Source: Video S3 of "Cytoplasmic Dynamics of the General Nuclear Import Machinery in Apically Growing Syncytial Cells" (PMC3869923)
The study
The authors tag importin-α (KapA, the cargo adapter) and importin-β1 (KapB, the transporter) with fluorescent proteins and examine where they are in living vegetative hyphae, which are multinucleate cells growing at the tip.

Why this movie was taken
To view both proteins in the same cell at the same time. It shows an untreated hypha of a diploid strain (MAD2620) carrying KapB::GFP and KapA::mRFP, each alongside an untagged copy. Both channels were captured strictly simultaneously with a dual-view system. The same hypha appears three times, stacked: two single channels in grey, then the merge (GFP green, mRFP magenta, overlap white). The caption says GFP is top and mRFP middle, but the merge colours suggest the reverse (top matches magenta); treat the order as unsure. From earlier work, KapA::mRFP marks the nuclear interior and KapB::GFP the nuclear rim. The clock is in seconds, 0.00 to 11.70 over 40 frames (about 0.3 s apart). No scale bar is visible.

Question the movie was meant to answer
Where is each protein inside and outside the nucleus, does its distribution change over these seconds, and how do the two channels compare?

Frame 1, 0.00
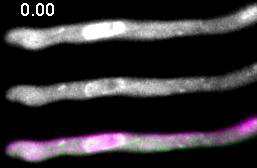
This hypha is one long, multinucleate cell in which every nucleus imports its proteins from the shared cytoplasm through nuclear pores. In the classical pathway, KapA binds cargo carrying a nuclear localization signal, and KapB binds KapA and carries the complex through the pore. Inside, RanGTP binds KapB and releases KapA and cargo; KapB returns bound to RanGTP, while KapA needs its own exporter. The movie asks how these two partners share the cell over seconds of steady, undisturbed traffic.

The nucleus nearest the rounded hyphal end, probably the tip, appears to be in interphase with import running. One protein fills it far above cytoplasmic level, as expected for KapA, and its magenta signal in the merge agrees, so I read the upper channel as KapA and the middle as KapB. KapB instead outlines the nucleus, consistent with carriers docked at or crossing pores, with a weaker pool inside. A darker pocket in both channels is probably the nucleolus, although KapA's near-saturated signal hides other internal detail. Both proteins also fill the cytoplasm, a ready pool for new import rounds. A KapA-rich region at the far end is probably a second nucleus. A small streak between tip and nucleus appears in both channels, so it could be a shared structure, autofluorescence or bleed-through.

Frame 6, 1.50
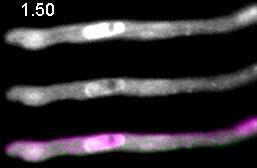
The import machinery holds a steady state while small patches run through the cytoplasm. KapA still fills the nucleus and KapB still outlines it, as expected if individual carriers exchange continuously without changing the overall pattern, although near-saturation would hide modest changes in KapA. The dark pocket stays in place and reads more clearly in both channels, which supports a nucleolus that largely excludes both proteins. Both cytoplasmic pools dim by about a tenth, which fits photobleaching.

The streak between nucleus and tip travels steadily tipward, covering roughly one hyphal width per second before it is lost in the swollen apical region. Behind the nucleus, a second patch shared by both channels appears at 0.60 and lies farther from the tip at 0.90. A directed run like the first is faster than diffusion would easily explain and fits motor-driven transport along microtubules; in other fungal hyphae, kinesin-3 and dynein move early endosomes both ways (PMC4148197). Simultaneous capture makes each of these one object, and this study's movies of each importin imaged alone show moving patches too. The streak therefore probably carries KapB and KapA, although autofluorescence or bleed-through is not ruled out here.

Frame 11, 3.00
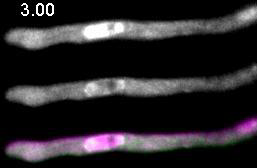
The import system stays at steady state at the nucleus: KapA remains concentrated inside, KapB stays enriched around the edge, and neither moves detectably between nucleus and cytoplasm. Individual carriers probably cross the pores many times in this interval, but balanced entry and exit would leave this picture unchanged.

The cytoplasm is busier. A diffuse patch present in both channels runs tipward along one flank behind the nucleus, coming closer to the nucleus from 1.50 to about 2.40 at roughly one hyphal width per second, clearest for KapB at 1.80 and fainter for KapA. Its pace matches the first streak, which suggests the same kind of motor-driven carrier.

The nucleolus now shows more fully. KapA's dark pocket, until now a notch on one side, extends at 3.00 into a dim band that nearly splits the nuclear signal, where KapB was already weak. That agreement supports a large nucleolus that both proteins largely avoid. The strip beside it is just leaving display saturation, so bleaching is likelier than nuclear division. The cytoplasmic pools dim together, KapA by about 12% and KapB by about 9%, without loss of sharpness, which also fits photobleaching better than redistribution.

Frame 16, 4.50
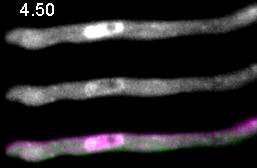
Import traffic stays balanced at the nucleus while a patch carrying both importin signals runs away from the tip. Far behind the nucleus, a compact spot moves backward from about 3.00 to 4.50, crossing from one side of the hypha to the other at roughly one hyphal width per second. It is bright for KapB and matched in place by KapA in several of the same frames. Together with the earlier tipward runs, it shows traffic in both directions, as expected if opposing motors share the microtubules; in fungal early endosomes these are kinesin-3 and dynein (PMC4148197).

KapA stays packed in the nucleus and KapB at its edge. KapA's cytoplasmic pool loses about a tenth and KapB's about half as much, the pattern expected if mRFP bleaches faster than GFP.

The nucleolus reads as a rounded compartment against one side of the nucleus, and KapA-rich nucleoplasm still joins the two ends past it. This strip keeps dimming gradually along with the rest of KapA, so the near-split at 3.00 fits easing saturation and not division. KapB is dimmer in this pocket than in the surrounding cytoplasm, which argues for real exclusion, probably because dense ribosome-building material leaves little room or few binding sites.

KapB's outline is patchy, strongest at both nuclear ends. Its brighter tipward end could be envelope seen obliquely or a nucleoplasmic pool, perhaps bound to RanGTP.

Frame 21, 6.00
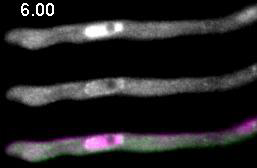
Import still looks balanced, with KapA packed into the nucleoplasm and KapB tracing the nuclear edge, and neither shifts lastingly toward the cytoplasm. Carriers are probably crossing the pores throughout without changing these totals.

The nucleolus now stands out as a compact, round compartment that coincides in both channels. Around it, KapB shows an intermediate level inside the nucleus, weaker than its rim but above the nucleolus, so part of KapB is probably nucleoplasmic, as expected if carriers enter before RanGTP frees their cargo. Envelope above and below the focal plane could add to that signal.

The KapA bridge beside the nucleolus goes on dimming gradually, in step with the cytoplasmic KapA pool, which loses about another eighth as mRFP bleaches. KapB's outline continues along that flank. This supports a single nucleus with a bulky nucleolus rather than division. The KapA-rich region farther back persists without matching KapB enrichment, which strengthens its reading as a second importing nucleus.

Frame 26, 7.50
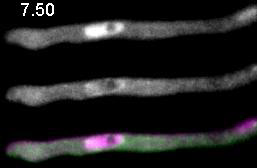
Import remains in balance: KapA stays concentrated in the nucleoplasm and KapB keeps its patchy enrichment at the nuclear ends, with no lasting transfer to the cytoplasm. KapA continues its steady dimming, losing about an eighth of its cytoplasmic signal in this interval while KapB loses only about 3%, and the merge shifts toward KapB. The nuclear end behind the nucleolus dims too. A loss from both compartments fits mRFP bleaching faster than GFP better than export, which should brighten the cytoplasm.

With less saturation, KapA now visibly wraps the nucleolus on both flanks, so nucleoplasm surrounds much of it. This further supports one intact nucleus. KapB's tipward end still looks more filled than outlined, so an interior pool or obliquely viewed envelope contributes there.

A short streak appears between nucleus and tip at 6.30, clearer for KapB and fainter for KapA, and is gone by 6.60. It may be another of the fast-moving patches, but one sighting gives no direction.

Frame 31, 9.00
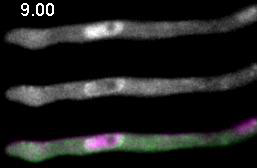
The two carriers now separate clearly within one nucleus while another patch bearing both runs toward the tip. KapA occupies the nucleoplasm, and KapB is strongest at the envelope. KapB's cap behind the nucleolus brightens above its usual level from about 8.10 and closes that end of the nucleus, favouring KapB at or near nuclear pores there. The tipward end shows a curved rim at 9.00, but across the interval it stays nearly filled, so rim and interior both contribute. A small focus change or pore-bound KapB turning into view could sharpen the cap; new recruitment is not shown.

Between nucleus and tip, a patch seen in both channels travels tipward along the hyphal edge from 7.80 into the apical swelling by about 9.00, at roughly one hyphal width per second, like the first streak of the movie. KapA's share is now fainter relative to KapB, as bleached mRFP would be; bleed-through of GFP would instead keep a constant share. The patch therefore probably carries both importins.

KapA keeps dimming in nucleus and cytoplasm while KapB's cytoplasmic level holds steady, which strengthens the case for mRFP bleaching over export. KapA remains well above cytoplasmic level and still surrounds the nucleolus, so import appears balanced.

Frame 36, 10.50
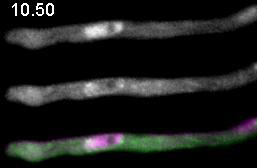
The nucleus holds its steady division of labour while patches carrying importin move in the cytoplasm on both sides of it. KapA stays concentrated in the nucleoplasm around the nucleolus, and KapB is enriched mainly at the nuclear ends. KapB's tipward end loses the curved rim of 9.00 and looks filled and patchy again, while the cap behind the nucleolus shrinks to a spot by 10.50. The balance between pore-bound and nucleoplasmic KapB at the tipward end remains open. Focus or noise is likelier than release from pores, because the cytoplasm shows no matching gain.

Behind the nucleus, an elongated KapB patch already moving at 9.00 runs tipward through 9.30, 9.60 and 9.90 and is close to the nucleus by 10.50, at nearly two hyphal widths per second. KapA accompanies it, clearly at 9.30 and weakly later. Tipward of the nucleus, spots on opposite flanks step back toward the nucleus between 9.30 and 10.20, each over about three frames, with KapA matching best at 9.60 and 9.90. Such speed and opposite directions fit motor-driven transport; the study's caption reports that losing the kinesin-3 UncA inhibits this movement. The motor itself is not marked here.

KapA also dims by about an eighth in the cytoplasm against 2% for KapB, as mRFP bleaching would predict.

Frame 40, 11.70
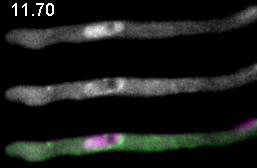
KapB again traces the nuclear envelope while KapA keeps filling the nucleoplasm. KapB's spot behind the nucleolus extends from 11.10 into a crescent that, by 11.70, curves around that end and runs forward along one flank as a fine line. Its return in the same place after fading at 10.50 fits a persistent pore-associated pool moving in and out of clear view better than release and re-recruitment. The two channels are slightly offset in the merge, but KapB's own channel shows this rim. The tipward end stays diffuse, so its mix of pore-bound and nucleoplasmic KapB remains unresolved.

KapA still surrounds the nucleolus and stays about three times brighter in the nucleus than in its dimming cytoplasmic pool. That contrast creeps up and does not fall, the opposite of net export; display scaling could produce such a drift, so net import is not shown. Over the whole 11.7 s, neither carrier shows a clear shift between compartments, consistent with balanced traffic, though individual crossings cannot be seen.

KapB spots appear along the hyphal edge near the apical swelling at 11.10 and again at 11.70, with little or no KapA match. Their positions form no consistent track, so their motion is unknown.

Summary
This hypha shares one cytoplasm among its nuclei, and each nucleus imports proteins through its pores. In the classical pathway, KapA binds cargo, KapB carries the complex inward, and nuclear RanGTP separates them. Here KapA concentrates in the nucleoplasm while KapB is enriched at the nuclear edge, and both also occupy the cytoplasm. This arrangement holds from 0.00 to 11.70, as expected if entry and exit balance, although single crossings are not visible.

The cytoplasm is not static. Small patches carrying signal in both channels run tipward (0.00 to 1.50, 1.20 to 2.40, 7.80 to 9.00, 9.00 to 10.50) and away from the tip (about 2.70 to 4.50), at one to two hyphal widths per second. This fits motor-driven transport in both directions.

A rounded pocket, probably the nucleolus, is poor in both proteins and is clear by 6.00. KapA's near-split at 3.00 came as display saturation eased, consistent with one undivided nucleus. KapA's cytoplasmic signal falls by more than half while KapB's falls by about a third, which fits mRFP bleaching faster than GFP better than export.

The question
The movie answers largely. KapA is mainly intranuclear, about three times its cytoplasmic level once saturation eases (9.00 to 11.70). KapB is enriched at the nuclear edge, with a substantial interior signal toward the tipward end and a large cytoplasmic pool. The channels thus differ at the nucleus but share the cytoplasm, the nucleolar gap and the moving patches. No clear transfer between nucleus and cytoplasm is visible, though early KapA saturation and later bleaching could hide modest shifts; within the cytoplasm, patches do redistribute over seconds. The upper channel is KapA and the middle KapB, because they reproduce the merge's KapA and KapB signals; the caption order is reversed.

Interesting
1. Patches in both channels run both ways. I am confident that they move, and fairly confident that they carry both importins: chance alignment is unlikely, KapA's share fades late as bleaching predicts, and this study's movies of each protein imaged alone show patches too. Its captions report that deleting the kinesin-3 UncA inhibits the movement. Whether the patches ride endosomes, or hold KapA bound to KapB, is unknown. Test with single-tag controls, an endosome marker in the same cell, and microtubule depolymerization.

2. Both carriers largely avoid the probable nucleolus (clearest from 6.00 to 11.70). Dense contents or few binding sites could exclude them. I am fairly confident of the depletion, less of the cause. Test with a nucleolar marker such as tagged fibrillarin, an inert fluorescent protein of similar size, and z-stacks.

3. KapB is strongest at the two nuclear ends throughout, as a cap behind the nucleolus and a nearly filled zone tipward. Pores could cluster there, more envelope could lie in the light path, or KapB could pool inside. I am confident of the enrichment, less of the cause, because the cap fluctuates. Test with a tagged nucleoporin in three dimensions, and use photobleaching recovery to compare ends and flanks.

